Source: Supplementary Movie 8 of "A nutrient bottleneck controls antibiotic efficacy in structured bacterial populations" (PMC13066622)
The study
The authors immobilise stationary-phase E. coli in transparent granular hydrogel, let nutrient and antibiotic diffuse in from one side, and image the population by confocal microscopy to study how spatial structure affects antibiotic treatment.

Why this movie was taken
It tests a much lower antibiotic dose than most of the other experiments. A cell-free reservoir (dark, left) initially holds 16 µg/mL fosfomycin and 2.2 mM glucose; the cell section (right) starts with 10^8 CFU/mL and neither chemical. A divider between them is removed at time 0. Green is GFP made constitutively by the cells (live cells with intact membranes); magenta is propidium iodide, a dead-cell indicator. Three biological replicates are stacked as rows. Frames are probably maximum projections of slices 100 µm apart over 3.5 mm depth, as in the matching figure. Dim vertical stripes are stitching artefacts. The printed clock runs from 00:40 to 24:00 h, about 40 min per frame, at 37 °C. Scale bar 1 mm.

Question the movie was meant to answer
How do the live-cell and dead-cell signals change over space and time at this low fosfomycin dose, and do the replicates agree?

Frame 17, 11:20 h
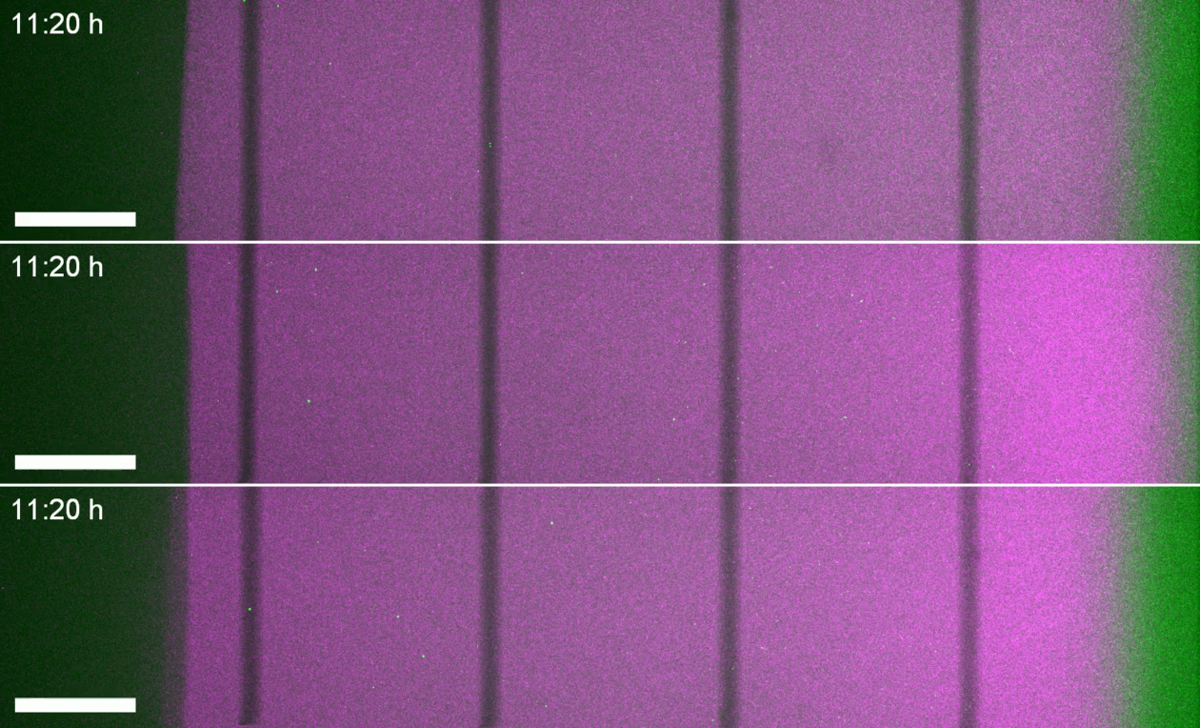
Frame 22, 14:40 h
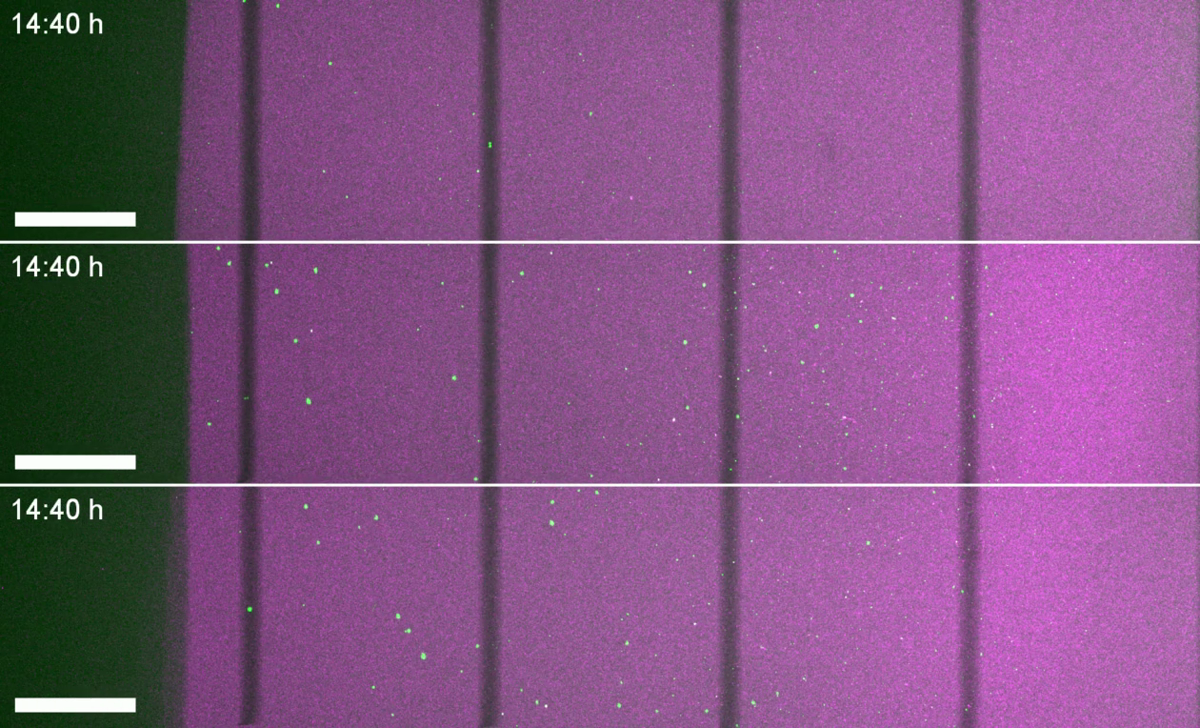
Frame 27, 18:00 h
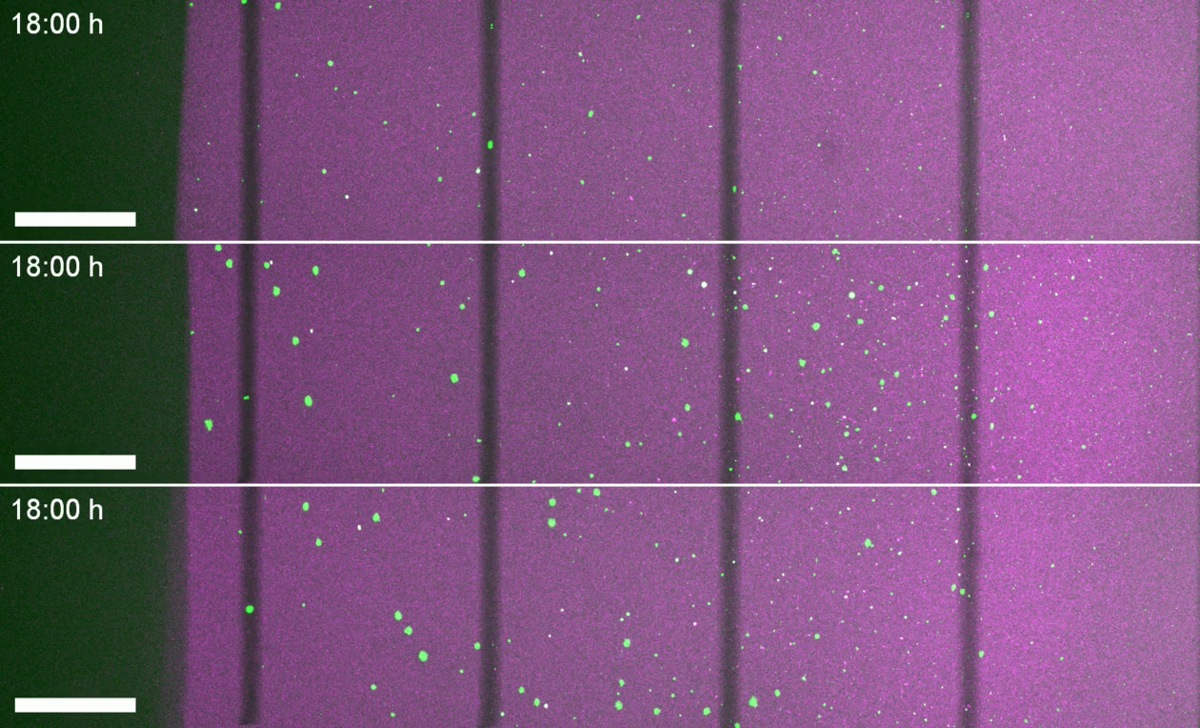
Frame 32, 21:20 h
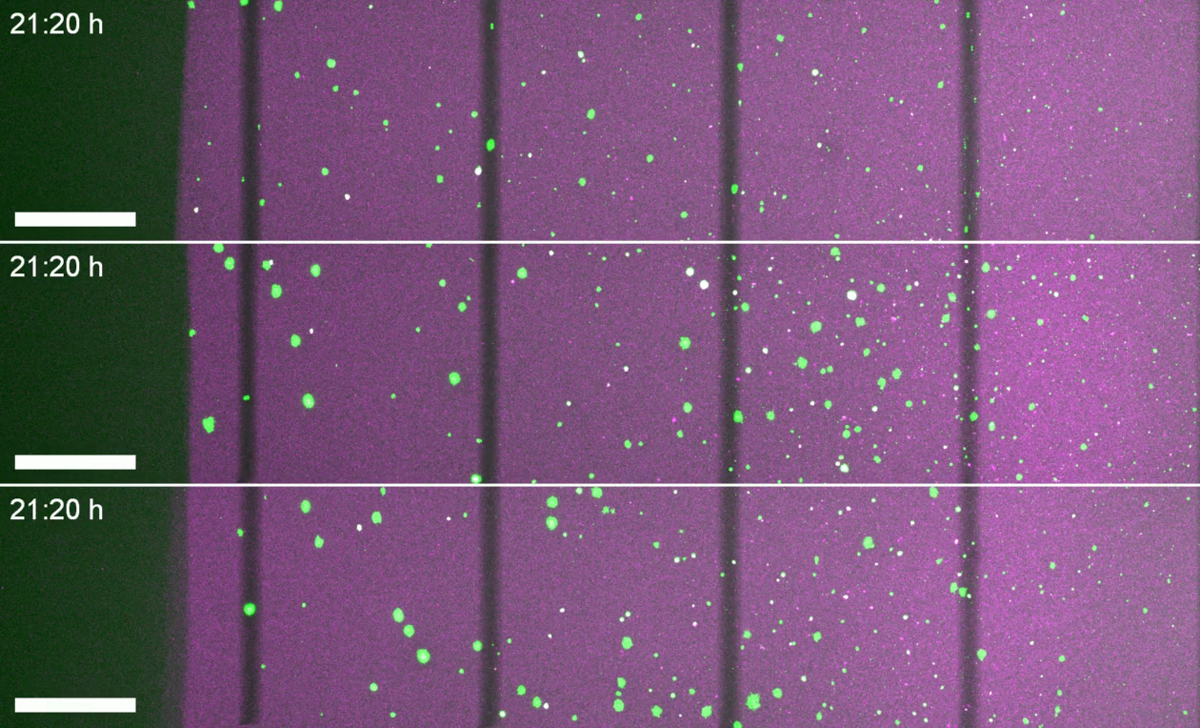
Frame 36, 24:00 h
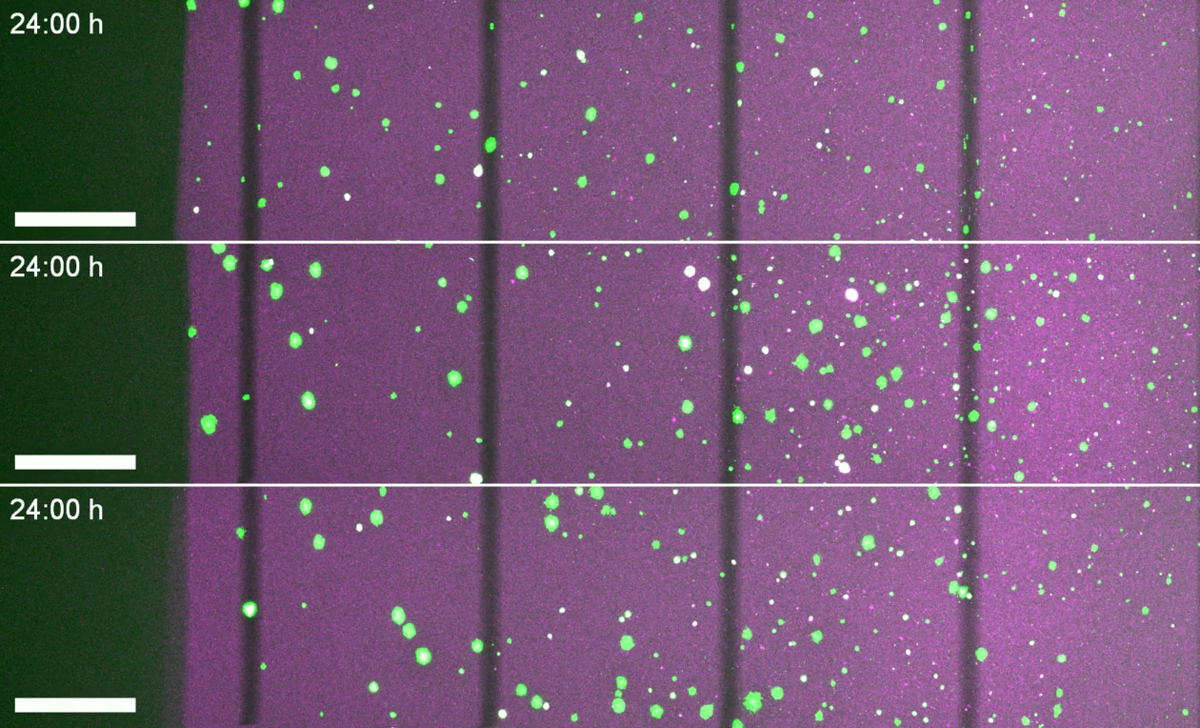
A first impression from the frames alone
Rare survivors regrow as fixed microcolonies whose density rises with depth. Seen: GFP spots keep their positions and enlarge to 24 h. In replicates 2 and 3 they are several times denser beyond about 4.5–5 mm than in the nearest 2 mm, although the surrounding population is permeabilised at both depths. Inference: uniformly scattered, fully resistant mutants would give a flat density, so survival probably depends on local drug exposure, on growth state when the drug arrived, or on lineages arising during the brief growth before death. The increase in replicate 2 begins near a tile seam, so an imaging contribution must be excluded.

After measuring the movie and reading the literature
More surviving colonies regrow farther from the drug
After a low dose of fosfomycin kills most of a gel-embedded E. coli population, the few survivors grow into fixed colonies that, in all three replicates, are 2.5 to 6 times more crowded several millimetres from the drug source than beside it; why is untested.

When fosfomycin and glucose diffuse into a gel of trapped stationary-phase E. coli, a front of death crosses the population and rare survivors later grow into colonies. Their positions are fixed: 187 of 198 large colonies were re-found four hours earlier, with a median shift under 0.4 px. The first reader noticed that they are denser far from the reservoir. That is correct in 3 of 3 replicates (571 spots): density at 4.5-7 mm is 2.5, 5.9 and 4.1 times that in the first 2 mm. It does not jump at the suspected stitching seam. Inverted images give no false spots, and bright and dim spike-ins show no consistent loss with depth.

Deep colonies appear later, and I first took this as a separate class of weaker survivors. A further test removed that reading. Colonies appear about 8-11 h after the local death front at every depth, with no trend in any replicate, so they are late because the front is late. Comparing depths at matched time after the front, density still rises about 3-, 5- and 4-fold. At stricter windows counts are few and the rise is not seen in every replicate.

The cause is untested: drug was not measured and no colony was recovered. The likeliest account is ordinary heteroresistance along a drug gradient. The authors' plating assay shows the fraction able to grow falling steeply between 4 and 16 ug/mL, and diffusion between two equal halves should give a peak of about 8 falling to 5 ug/mL over 8 mm. The direction fits, the size does not: the raw curve predicts over a hundred times more colonies than seen. A fitted shift helps at 16 ug/mL but under-predicts 64, and my simulation of the paper's equations failed on front speed and deep colonies.

Arrival time, slow ramp and starvation remain open, because all change together with depth and the slopes at 64 ug/mL overlap those at 16. Growth before death is disfavoured by reasoning, because trapped siblings share one site; the clustering test is weak.

The rise repeats at 64 ug/mL in 2 of 3 replicates; the dense-population movie is too short in range to test it; no colonies grow at 2048 ug/mL, though that movie was probably imaged differently. The paper reports the microcolonies, their increase at lower dose, and heteroresistance. Its Fig. 5B shows the depth pattern without counting or mentioning it. New here are the depth count and its persistence at matched age. The first reader's uniform-mutant argument holds; the choice among exposure, growth state and lineage remains inference.

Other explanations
1. Arrival time, slow ramp, or starvation and growth state when the drug arrives. For: slopes overlap at 16 and 64 ug/mL. Against: no direct evidence; collinear with dose here. The constant lag after the front does not separate it. About 33%, possibly together with the leading account.
2. Lineages or mutants from brief growth before death. No excess of pairs under 0.2 mm (p = 0.82, 0.73, 0.95), but this is weak because trapped siblings would merge into one spot. The stronger argument is inference: siblings sharing a site do not add colonies, and new mutation over one or two divisions of about 7e5 cells per mm is unlikely to add 25-40. About 6%.
3. Uniform, fully resistant mutants only: would give flat density; contradicted in 3 of 3 replicates here.
4. Longer time since death or growth near the source: would favour more visible colonies near, the opposite; matched-age counts still rise. About 3%.
5. Starting-density gradient: GFP flat. About 3%.
6. Imaging or tile artefact: seam, inverted, bright and dim spike-in tests negative. About 3%; not excluded for the flattening at the far edge.

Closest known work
Nearest: PMC13066622 (source, opened): same colonies and heteroresistance explanation. Left as new: the count by depth, and that it persists at matched time after the local front.
PMC7039976 (opened passages): in droplets at fixed cefotaxime levels, the fraction of single E. coli cells founding a colony falls with concentration. Same principle; other drug, no diffusion or space.
PMC11840249 (opened passages): fosfomycin inner colonies of Klebsiella in disk diffusion, linked to heteroresistance; passages read give frequency and MIC, not density by distance.
PMC12993851 (opened passages): E. coli metabolic knockdowns regrow after fosfomycin through a 1e-4 to 1e-5 subpopulation; well mixed.
Openings only: PMC11777122 (E. coli fosfomycin inner colonies), PMC9093743 (nutrient gradients in colonies).

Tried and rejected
Withdrawn: two classes, early resistant colonies at all depths and late weak ones at depth. Colonies visible by 14 h (4,7,1,0; 10,10,28,7; 9,11,14,4 by depth bin) seemed to differ from later ones, but lag after the local front has no depth trend, so the split mostly reflects later front arrival. Tile-seam step: none at the 4.5 mm seam. Pair clustering: none, weak test. Radial growth by depth: no trend at 16 ug/mL (p = 0.61, 0.52, 0.76), but at 64 one of three replicates slows with depth (p = 0.0185; others 0.06, 0.12). Dynamic simulation: failed on front speed and deep colonies. First segmentation script gave no output and was rewritten.

